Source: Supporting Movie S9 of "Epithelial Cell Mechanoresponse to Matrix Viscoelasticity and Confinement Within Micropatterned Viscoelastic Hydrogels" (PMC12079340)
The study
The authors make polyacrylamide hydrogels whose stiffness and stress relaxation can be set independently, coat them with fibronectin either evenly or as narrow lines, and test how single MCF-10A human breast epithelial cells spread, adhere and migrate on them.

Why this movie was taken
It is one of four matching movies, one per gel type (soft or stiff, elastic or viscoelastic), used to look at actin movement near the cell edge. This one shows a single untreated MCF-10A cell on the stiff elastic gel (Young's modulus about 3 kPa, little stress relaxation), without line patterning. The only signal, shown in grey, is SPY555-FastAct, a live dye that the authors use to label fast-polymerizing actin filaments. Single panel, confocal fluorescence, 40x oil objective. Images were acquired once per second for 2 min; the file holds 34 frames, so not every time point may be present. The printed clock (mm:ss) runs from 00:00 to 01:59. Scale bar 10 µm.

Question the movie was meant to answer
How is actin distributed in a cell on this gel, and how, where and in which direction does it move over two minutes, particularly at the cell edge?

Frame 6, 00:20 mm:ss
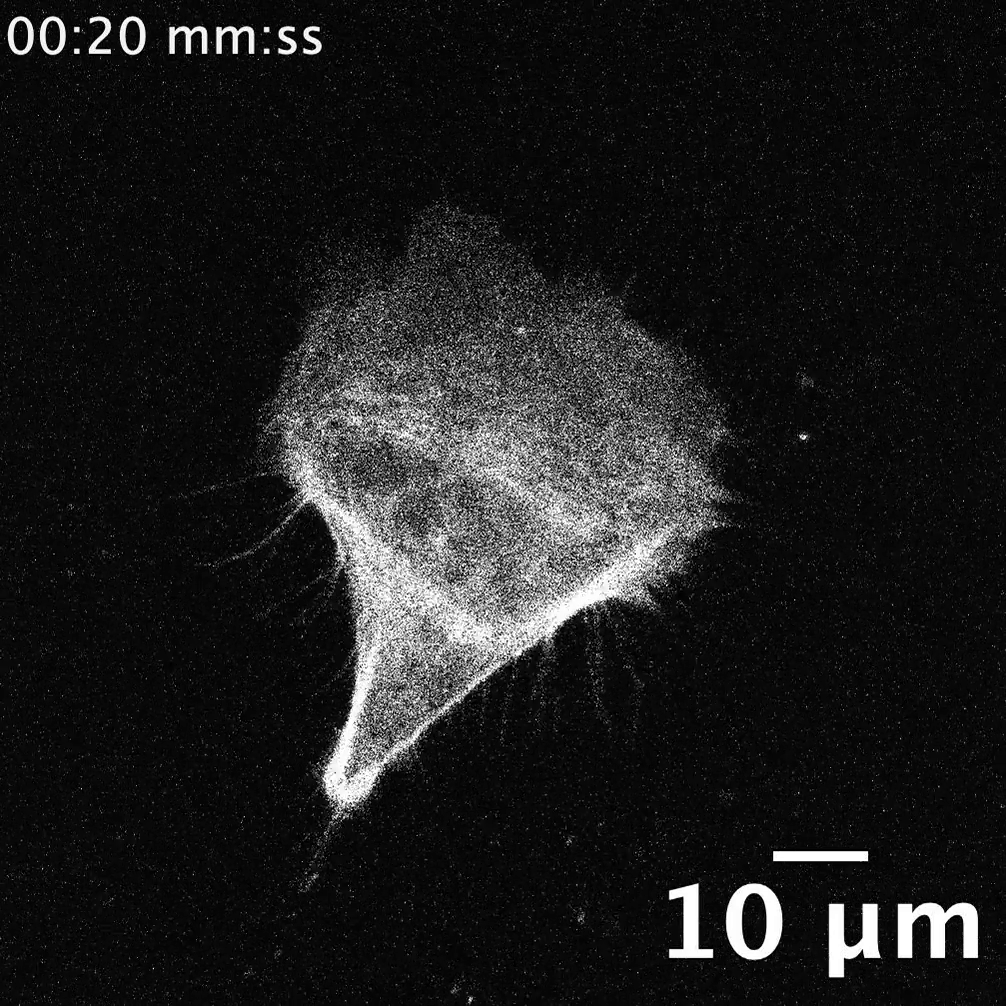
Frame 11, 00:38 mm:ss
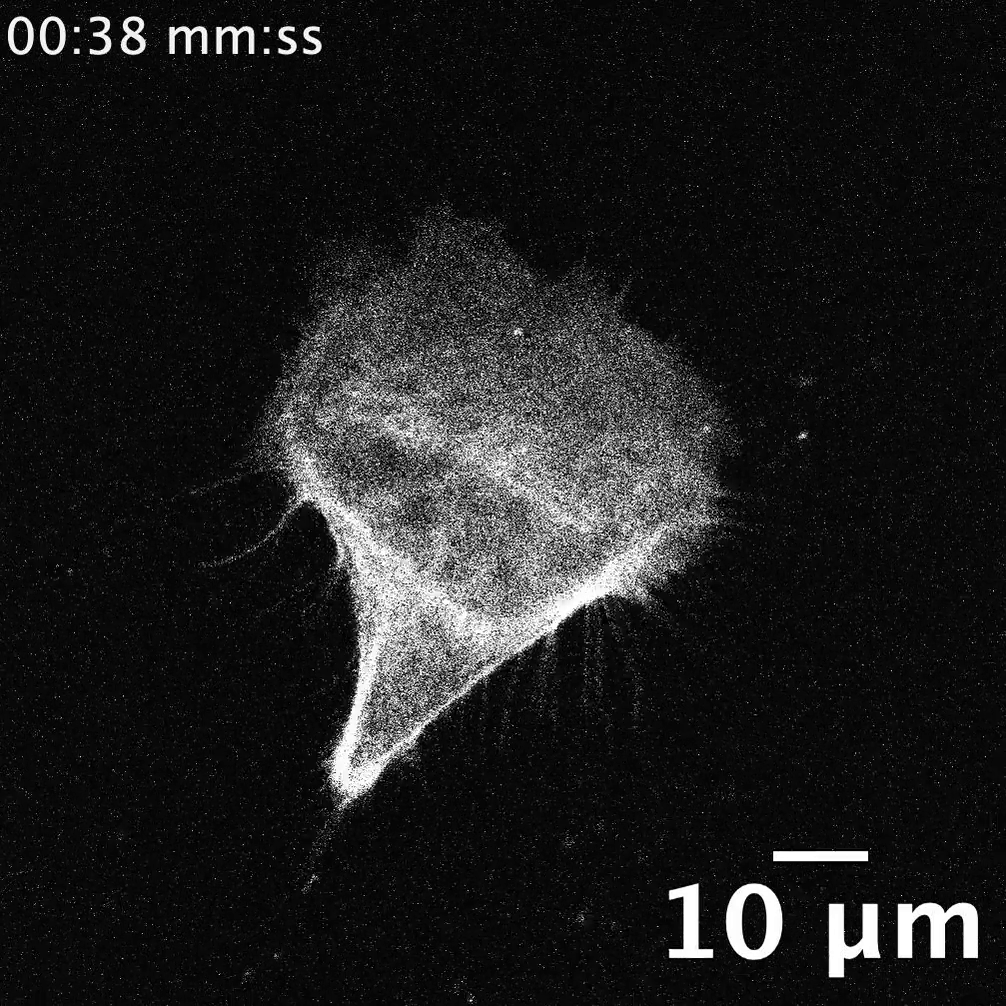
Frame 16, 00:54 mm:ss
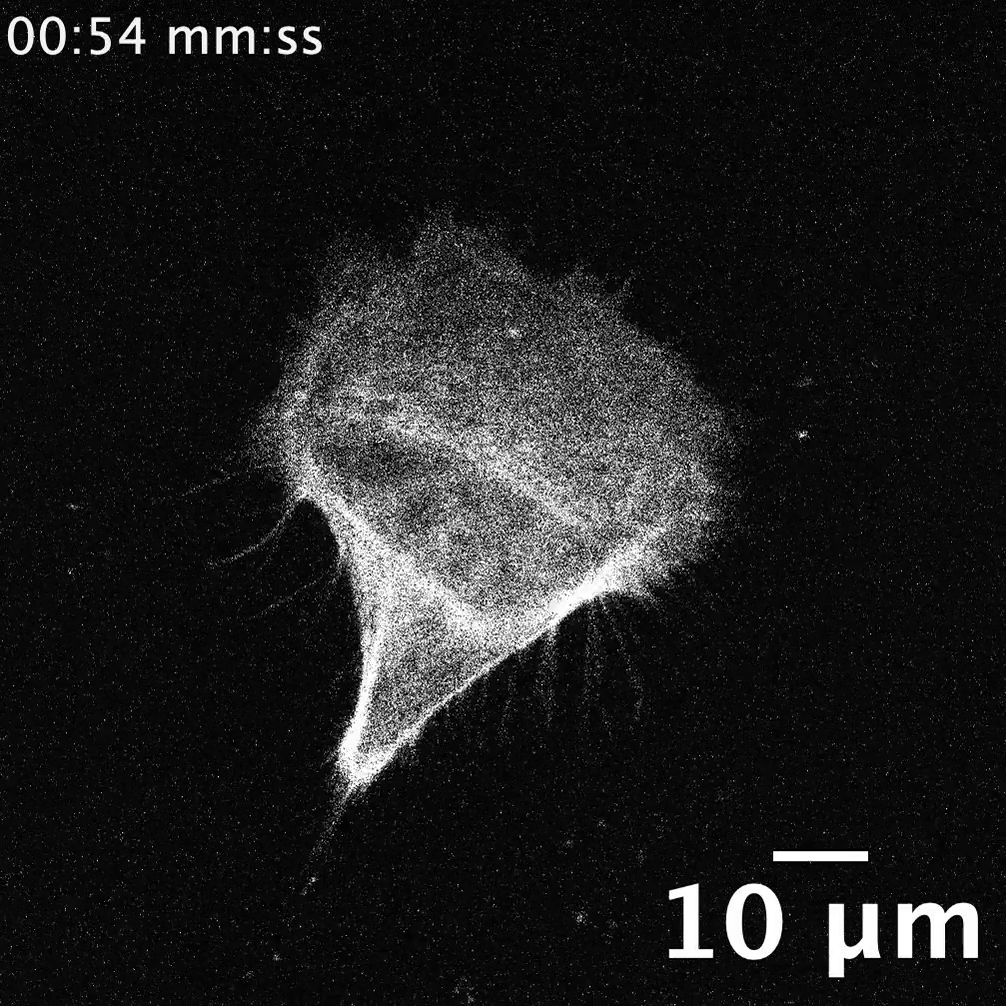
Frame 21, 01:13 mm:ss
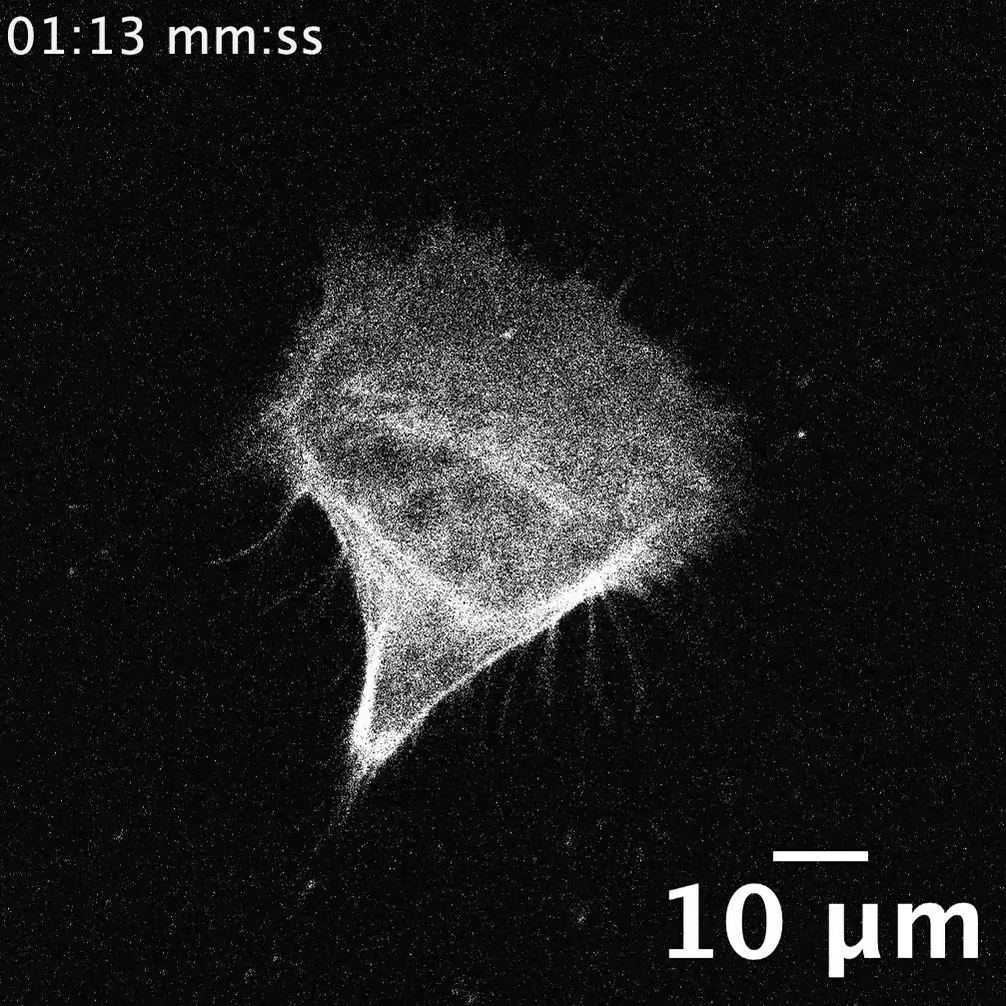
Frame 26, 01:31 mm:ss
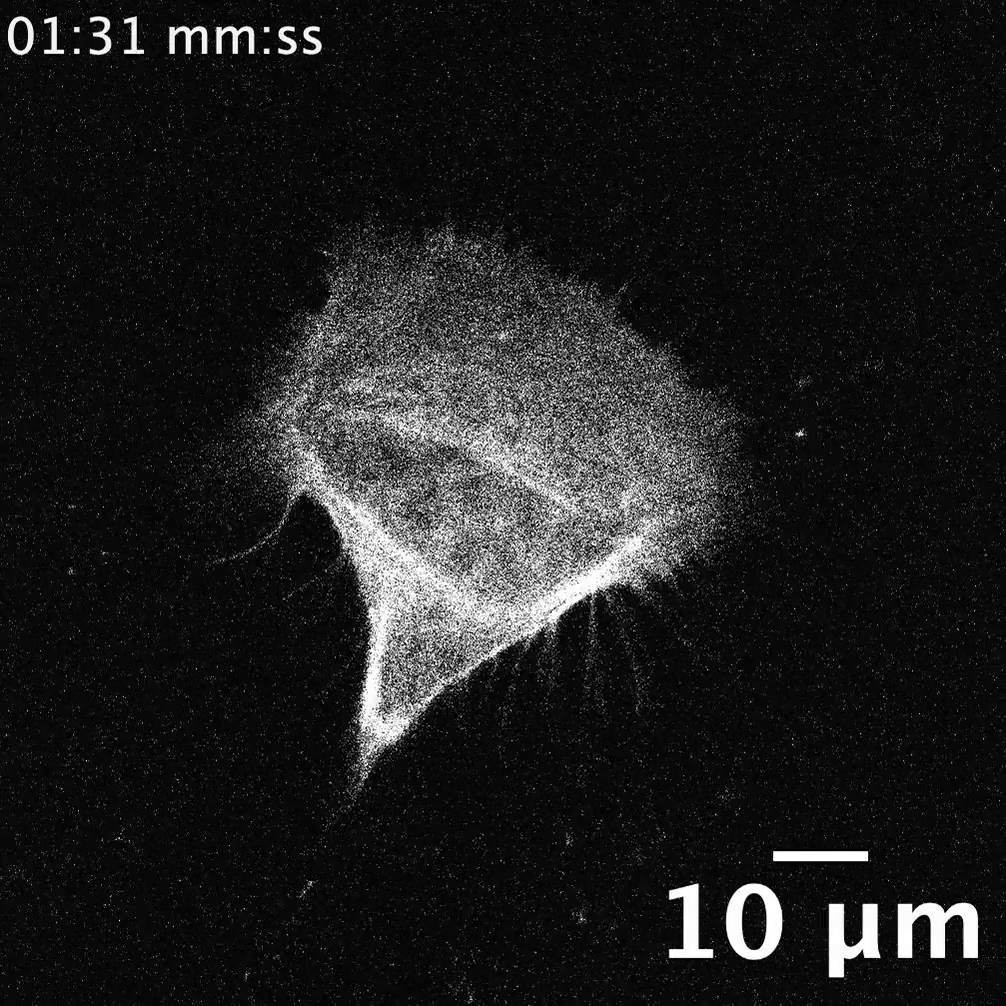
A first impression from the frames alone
Rear retraction is paired with sideways spreading, not frontward advance. In the frames, the tail shortens by about 10 µm while the front apex recedes by about 3 µm. Faint actin spreads out at both lateral corners, late on the side bearing the fan of parallel retraction fibres. Cell length therefore falls and width rises. In fibroblasts, tail release is known to promote spreading, classically at the front. Here the gain is beside the tail-to-apex axis, at the ends of the contractile bundles. Inference: freed membrane or lowered tension may be used at the corners, or the cell may be losing its old axis before a turn. Lengthwise contraction with passive sideways flattening is the simpler alternative.

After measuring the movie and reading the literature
Shrinking tail accompanied by thin sheets spreading sideways
In one filmed human breast cell, over two minutes, the tail pulled in by about 8-10 micrometres while thin, faint actin sheets grew out at both sides and the front tip slipped back; whether the tail's release caused the spreading is untested.

The tests that would settle cause could not be run: there is no second tail-retracting cell, no tail cutting, no membrane label and no film beyond two minutes. What follows describes one cell.

As this breast epithelial cell draws in its tail, it grows broader. The tail end moves in 8-10 um, while faint actin appears at 2 of 2 side corners: the low-threshold edge advances about 6.5 um on the left and 3.4 um on the right, less at higher thresholds. Length falls from 69 to 58 um, width rises from 52 to 61 um and area falls 3%. Background subtraction keeps the result, far specks do not drift and a nearby control region stays dark. The observation is real.

The front as a whole does not recede. The apex loses 2.7 um, but the left shoulder gains 3.4 um, and front area is balanced, 44 gained against 42 um2 lost.

Passive flattening fits poorly. A squeezed body should push its bright edge outward; it moves +0.4 um left and -0.6 to -0.7 um right. Only thin sheets extend, and on the left one overgrows old retraction fibres. I infer active protrusion, but actin filling membrane already present is not excluded.

Cause is not shown. The tail starts at 15 s, the left corner at 21 s and the right at 54 s, an order that permits cause. Against it, the front shoulder starts at 11 s, detrended correlations disagree in sign, and tail acceleration is at 46 or 79 s depending on threshold. Of 3 matching actin movies, 0 repeat the pairing: the stiff viscoelastic cell is nearly static, the soft elastic one protrudes without a retracting tail, and the soft viscoelastic one retracts its rear while advancing in front. None has a long tail, so this is a weak test.

Gel specks give a mechanical hint. Two of two clear ones behind the tail move away from the cell by 0.7-1.05 um, as an elastic gel would if tail pull fell. One beside the right corner moves about 0.7 um up and inward, but specks on the left hardly move. This is not a traction measurement.

The source paper uses these movies for retrograde-flow kymographs; the text read and Figure 3 do not report this. Figure S10 was not opened. The nearest paper opened shows rear retraction followed by protrusion at the opposite end in Dictyostelium; low membrane tension releases actin assembly in neutrophils. What remains new is the sideways placement, in a single cell.

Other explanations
(1) Passive sideways flattening by lengthwise contraction: about 10%. For: length falls, width rises, area nearly constant. Against: bright body edge does not move out at either of 2 corners; different onsets. No height data, so not excluded. (2) Corner protrusion independent of the tail, coinciding by chance or by a shared contractile change: about 55% for the causal question. For: front shoulder moves first, corners differ in onset by about 30 s, S11 protrudes 2-3.6 um without tail retraction. Against: order and near-constant area permit a link. (3) Pre-existing membrane filling with labelled actin: about 10%. For: no membrane label, very faint rim, threshold-dependent extent. Against: progressive overgrowth of the left fibre. (4) Focus, drift or brightening artefact: about 5%. For: slight speck amplitude tilt, rising background. Against: still far specks, quiet control region, background-subtracted gain. (5) Early turn or loss of axis: untestable in 2 min.

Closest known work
Nearest opened: PMC5863766, Dictyostelium leaving a repellent: rear retraction first, front actin and protrusion about 13-16 s later. Same: retraction then protrusion. Different: protrusion is at the opposite end, amoeboid cells, many cells counted. Left as new here: the sideways placement in one MCF-10A cell, without proof of cause. PMC4900667 (opened): in neutrophils membrane tension limits actin assembly and secondary fronts; a possible mechanism, no tail release in the passages read. PMC6863396 (opened): low rear membrane tension promotes rear retraction; no corner spreading in passages read. PMC7374753 (abstract only): perpendicular lateral protrusions in fibroblasts on fibres. PMC3086868 (abstract only): adhesion sets keratocyte shape. Retraction-induced spreading of fibroblasts (Chen; Dunn and Zicha) is from memory; the search did not find it, so it is a lead that may make this already known.

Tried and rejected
Detrended correlation of edge positions with the tail: -0.42 left, +0.50 right, 0.07 shoulder, -0.30 apex; inconsistent, no support for coupling. Raw correlations (-0.99, -0.96) are only shared trends. Radial edge map: spikes where fibres cross the threshold, display only. DIC movie S1: overall length-width correlation -0.08; 108 windows with >15% length loss had median width +7% and area -11%, but debris is segmented as cells and regression to the mean applies, so not used. Specks on the fibre fan and flanks followed fibres and were discarded; specks on the left moved only 0.1-0.25 um, so there is no clear inward pull at the stronger-spreading left corner. The script in a check stopped with an error before the flank edge controls were computed; the control that remains is the region in a check.

